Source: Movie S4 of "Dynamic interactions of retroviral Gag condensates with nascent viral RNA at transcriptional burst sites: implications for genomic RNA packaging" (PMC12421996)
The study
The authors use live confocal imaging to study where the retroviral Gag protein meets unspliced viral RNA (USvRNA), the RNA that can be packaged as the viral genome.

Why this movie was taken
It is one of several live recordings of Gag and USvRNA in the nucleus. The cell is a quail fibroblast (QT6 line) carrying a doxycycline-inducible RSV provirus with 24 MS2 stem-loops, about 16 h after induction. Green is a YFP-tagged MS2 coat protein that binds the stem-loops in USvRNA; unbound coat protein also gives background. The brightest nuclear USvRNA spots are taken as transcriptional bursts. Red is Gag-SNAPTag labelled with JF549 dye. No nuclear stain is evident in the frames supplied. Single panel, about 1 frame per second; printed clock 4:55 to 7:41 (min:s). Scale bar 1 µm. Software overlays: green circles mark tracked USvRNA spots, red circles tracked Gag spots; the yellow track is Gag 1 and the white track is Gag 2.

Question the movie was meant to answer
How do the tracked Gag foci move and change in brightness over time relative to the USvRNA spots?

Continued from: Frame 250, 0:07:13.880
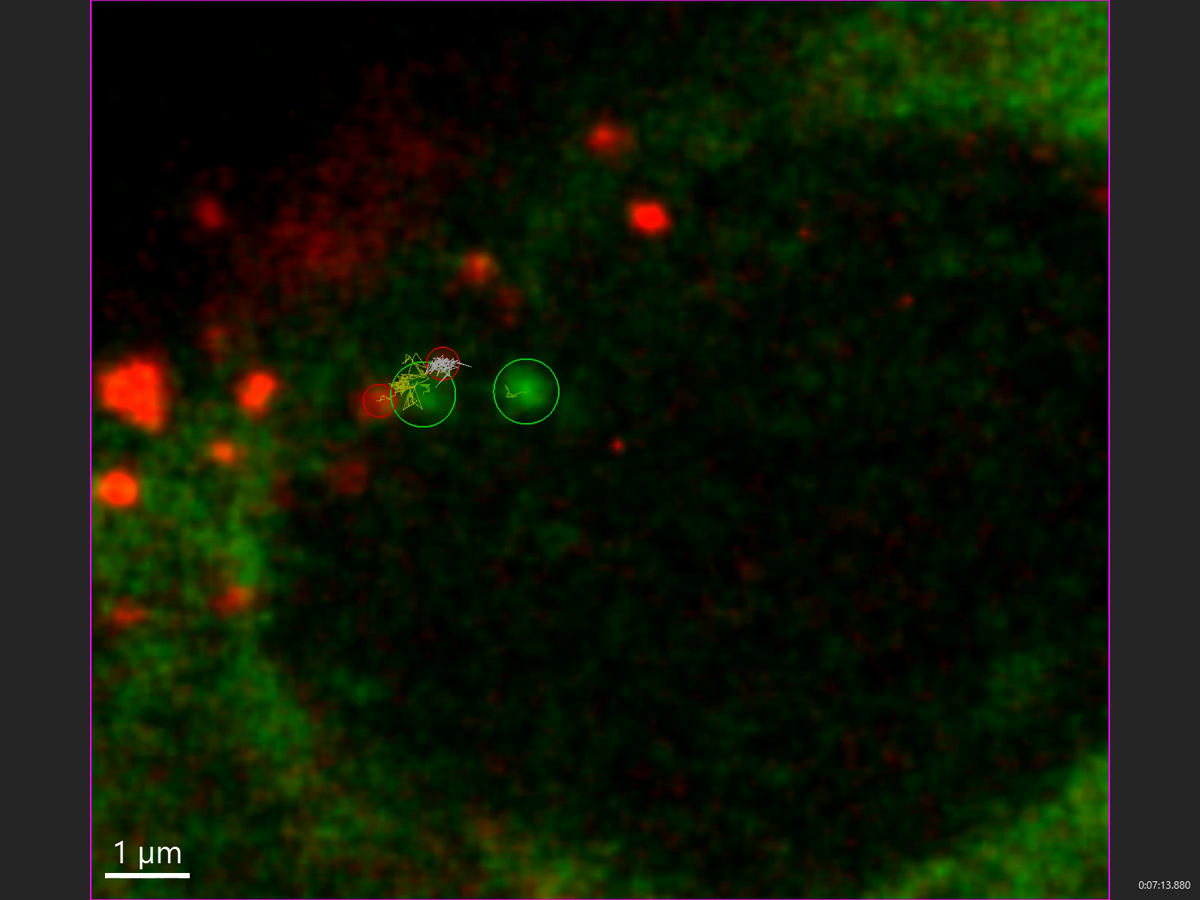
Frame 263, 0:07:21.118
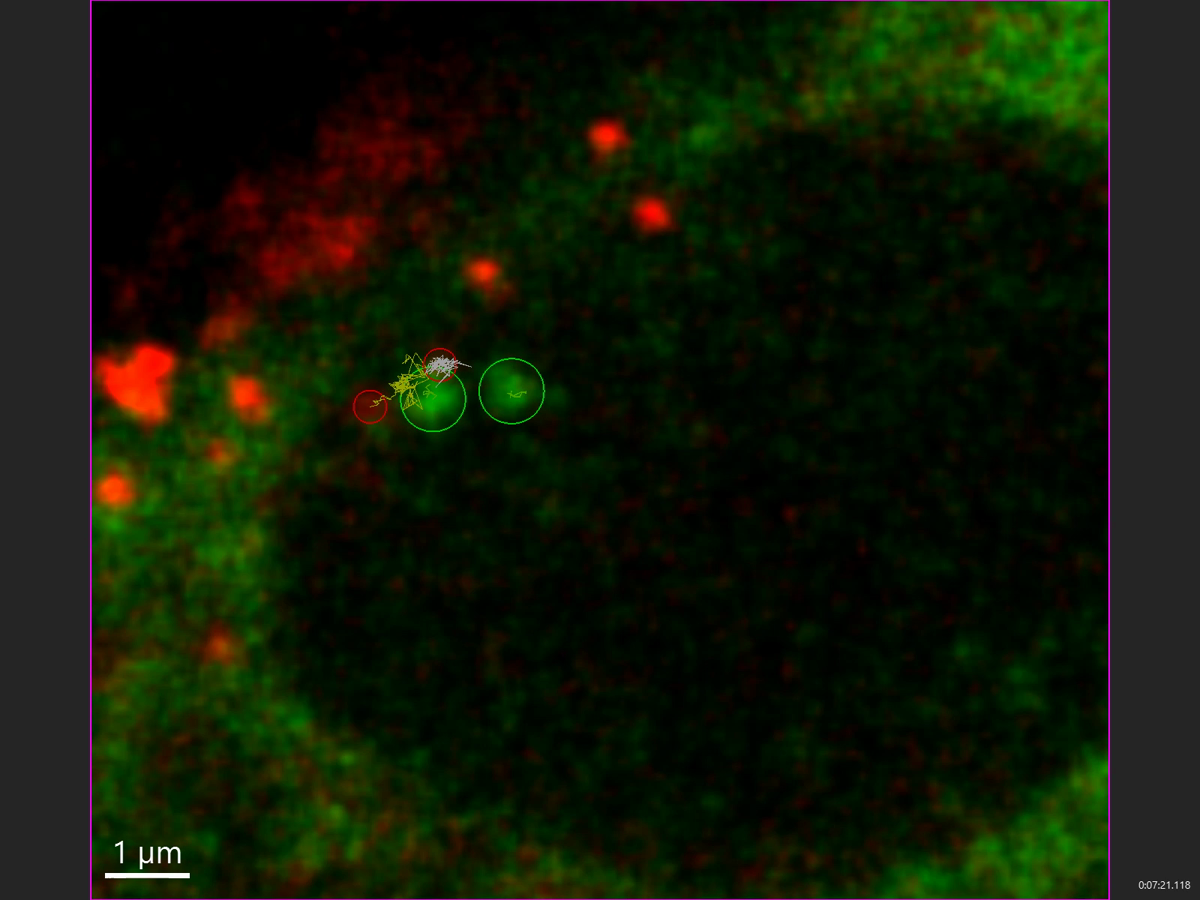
Gag 1 drifts farther from the outer USvRNA focus and does not return, so their separation has now lasted through this interval too. Its distance widens unevenly from about 0.5 to 0.75 µm, roughly half through Gag 1's own movement toward the cytoplasm and half through the RNA shifting the other way. Gag 1 loses about a third of its signal but stays well above nuclear noise, while the diffuse marginal Gag brightens. A depth change is therefore likelier than Gag disassembly.

The outer RNA ends brighter and more compact than the inner one, reversing their usual ranking. More nascent transcripts could do this, but its brightening with marginal Gag recalls the earlier depth-linked flicker. It gains signal without Gag 1, and Gag 2 stays about 0.4 µm away without brightening, so Gag does not accumulate with the RNA.

The two RNA sites approach within about 4 s, from 1.2 to roughly 0.9 µm, and stay close, probably through local chromatin motion.

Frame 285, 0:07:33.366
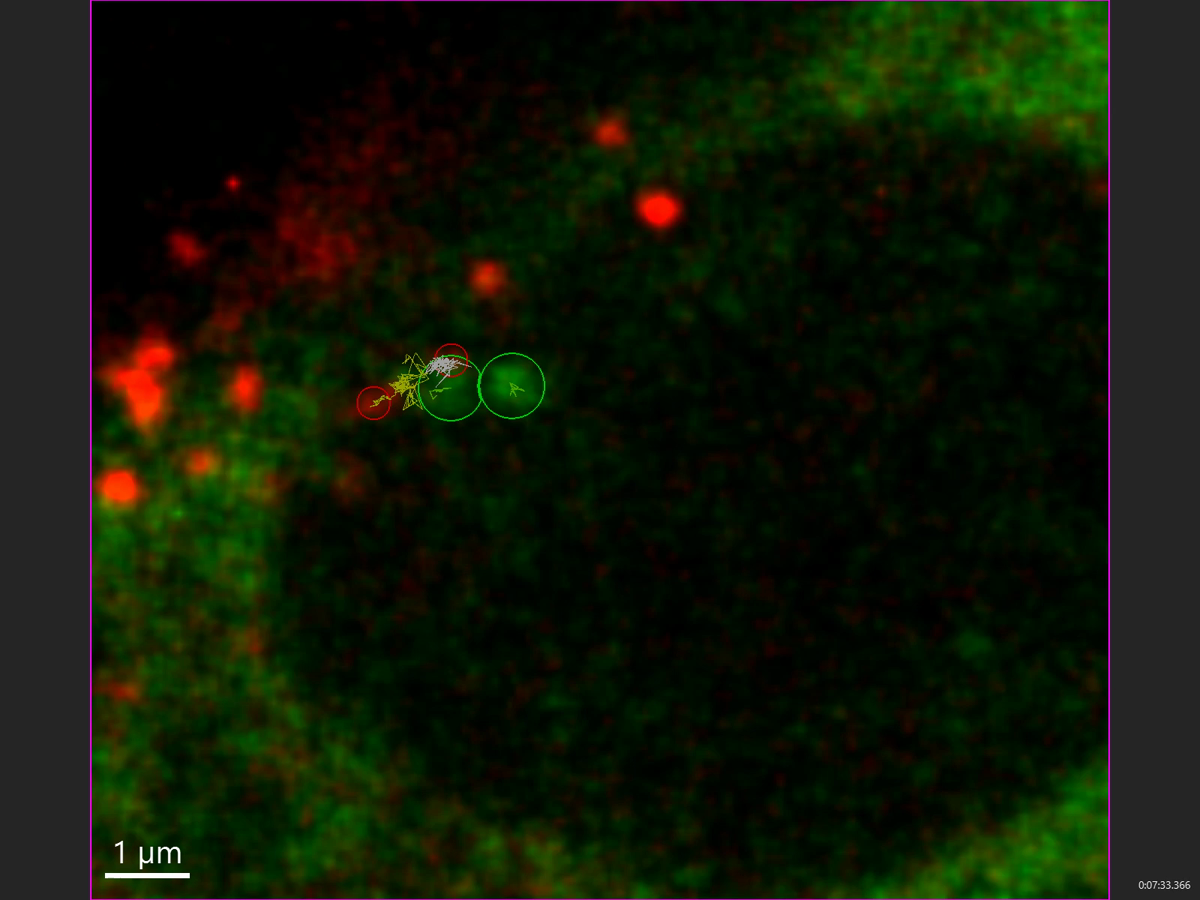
The outer USvRNA focus loses its brief prominence, and Gag 1 never re-enters it. The RNA broadens first and dims by about a quarter over some 4 s as diffuse marginal Gag also fades, so a depth change explains this more simply than transcript release, although rearrangement may contribute. The inner RNA's core strengthens soon after, but the two sites then stay close in strength, and the outer one is the fainter at the end. A Gag focus by the nucleus sharpens as marginal Gag weakens, again pointing to depth.

Gag 1 creeps back to about 0.6 µm from the outer RNA for several seconds, then ends about 0.9 µm away, largely because the RNA position shifts toward the inner site. Its widening separation is therefore not steady outward travel. Gag 1 remains detectable but dimmer, and now lies in an elongated Gag streak reaching toward the cytoplasm. The streak could hold a second Gag focus, so its exact position is less certain.

Gag 2 keeps about 0.3–0.4 µm from the outer RNA and follows part of its shift, consistent with a shared chromatin environment without capture. The RNA sites fluctuate between 0.8 and 1.05 µm apart, then reach about 0.7 µm; the last approach may be partly centring error on the dim outer focus.

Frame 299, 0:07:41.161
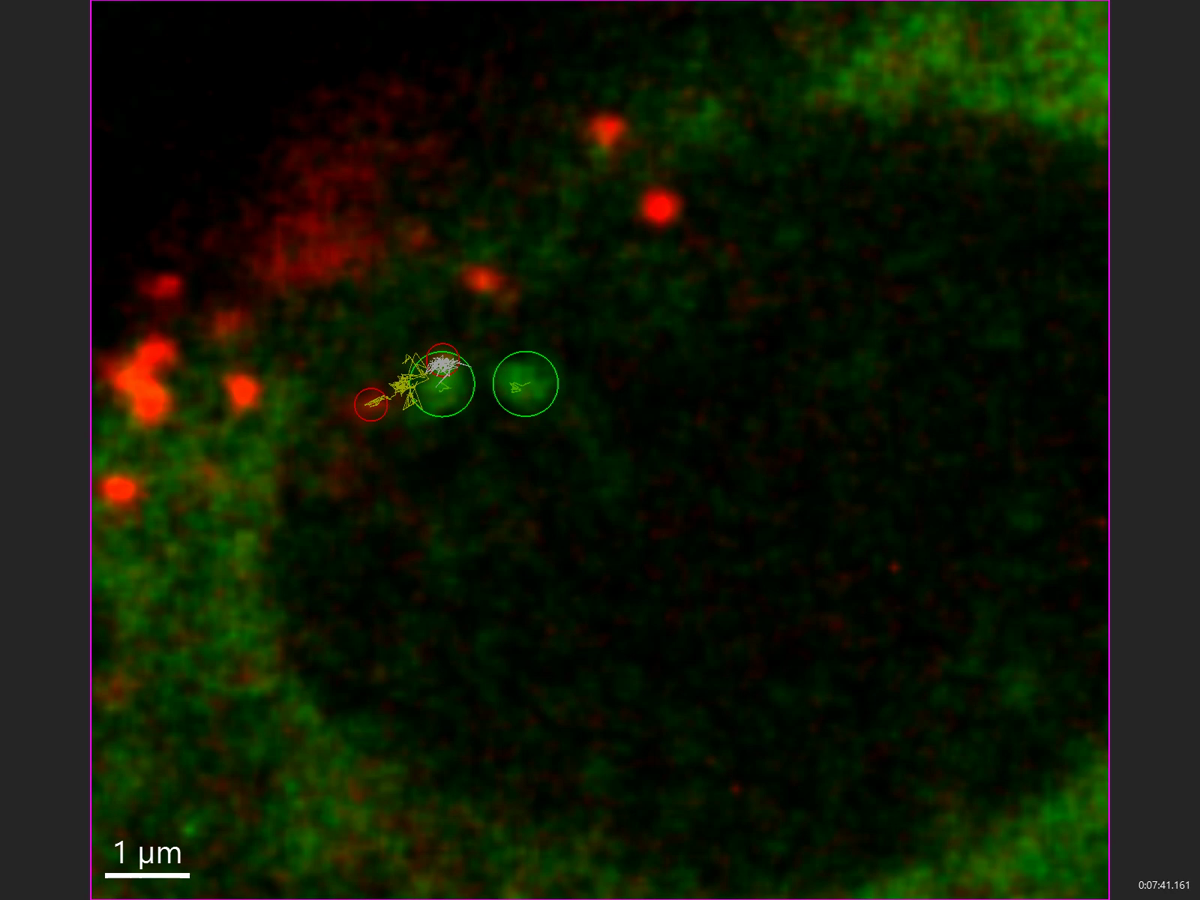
Gag 2 makes its closest sampled approach to the outer USvRNA focus, while Gag 1 stays away. Gag 2 lies within about 0.25 µm of the RNA centre for some 4 s, reaches roughly 0.15 µm, then is back at 0.3 µm about a second later. The RNA's own small shift contributes, so this is another brief encounter without capture. Gag 1 jitters 0.75–0.95 µm away with no net travel, so no re-association is seen after its minute-long stay.

Both RNA sites brighten around that closest approach, and the outer one remains clearer than at the start. Gag 2 does not brighten with it, and diffuse marginal Gag rises too, so new transcripts cannot be separated from a depth change. The RNA sites return to about 1 µm apart as the outer one sharpens, supporting partial centring error in their last approach.

Overall, Gag lies over this RNA for about two minutes, counting Gag that the tracks missed, then moves off without visible RNA. Gag 1 brightened during that stay but was brightest after leaving, so the gain is not tied to RNA contact, and overlap in depth remains possible.

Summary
This quail fibroblast transcribes an RSV provirus and makes Gag, which from other work enters the nucleus and binds the packaging signal of unspliced RNA. Two USvRNA foci persist from 4:55 to 7:41, usually about 1 µm apart. The inner one is clearly stronger for the first minute and is the better burst candidate; later they are similar. The inner focus loses about a third of its signal, more than the 10–20% lost from cytoplasmic coat protein, so reduced transcription or depth may add to bleaching.

Gag lies over the outer RNA from the start until about 6:58. The Gag 1 track covers this only partly: from about 5:20 to 5:39 its marker sits beside the RNA while another Gag focus lies inside it, and the marker then joins that Gag. Gag 1 leaves after 6:52 and ends 0.75–0.95 µm away, with no Gag left over the RNA. Gag 2 stays in the gap, makes brief contacts, and comes within about 0.15 µm of the outer RNA at 7:40. The inner RNA holds no persistent Gag.

Both RNA foci shift 0.4–0.6 µm inward while Gag 2 hardly moves overall, so changing overlap partly reflects RNA moving past Gag. Stable capture is not supported, and intranuclear location remains inferred.

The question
Partly answered. For position, Gag stays over the outer RNA for about two minutes and Gag 1 is tracked over it for about one, then moves toward the cytoplasm. Gag 2 stays in a small region and meets the outer RNA repeatedly and briefly, partly because the RNA moves toward it.

For brightness, Gag 1 changes and Gag 2 does not. Gag 1 is weak but above nuclear noise at first, roughly doubles during its stay over the RNA, peaks at about 2.5 times its starting level at 7:04–7:14 after leaving, then drops by a third. Gag 2 fluctuates around a constant level. The rise therefore does not follow RNA contact. Slow focus drift contributes, since marginal Gag halves and an untracked Gag patch brightens, but Gag 2's constancy argues against one uniform drift.

From moment to moment, the outer RNA brightens with marginal Gag (correlation about 0.8), while Gag 1 and Gag 2 dim (about −0.6). Gag and this RNA are thus probably sharpest at different depths, and some overlap may be projection. Reversible binding and shared confinement remain possible; z-stacks are needed.

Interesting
1. The RNA foci and the nearby inferred nuclear edge (0.3–0.4 µm) shift inward, while Gag 2 stays put and Gag 1 and the untracked patch move toward the cytoplasm. Both tracked foci also brighten and fade with some cytoplasmic Gag foci, opposite to the outer RNA. Gag may be uncoupled from chromatin, or lie at the envelope or in cytoplasm above or below. The displacement is fairly sure, the location unsure. Label the lamina and chromatin, and track in 3D.

2. The RNA foci stay paired while moving together. They could be neighbouring proviral copies, replicated sister loci, or a transcription site with a released RNA cluster. Pairing is fairly sure, identity unknown. Combine DNA FISH with intron-specific RNA FISH, and check whether transcription inhibition removes both.

3. A faint Gag patch lies just inside the inferred nuclear edge throughout, without an RNA focus, and moves about 0.4 µm toward the cytoplasm. It could be Gag held near the envelope during import or export, or out-of-focus cytoplasmic Gag. Its persistence is fairly sure, its location unsure. Use a lamin marker and z-stacks, then block CRM1 or compare nuclear-import mutants.

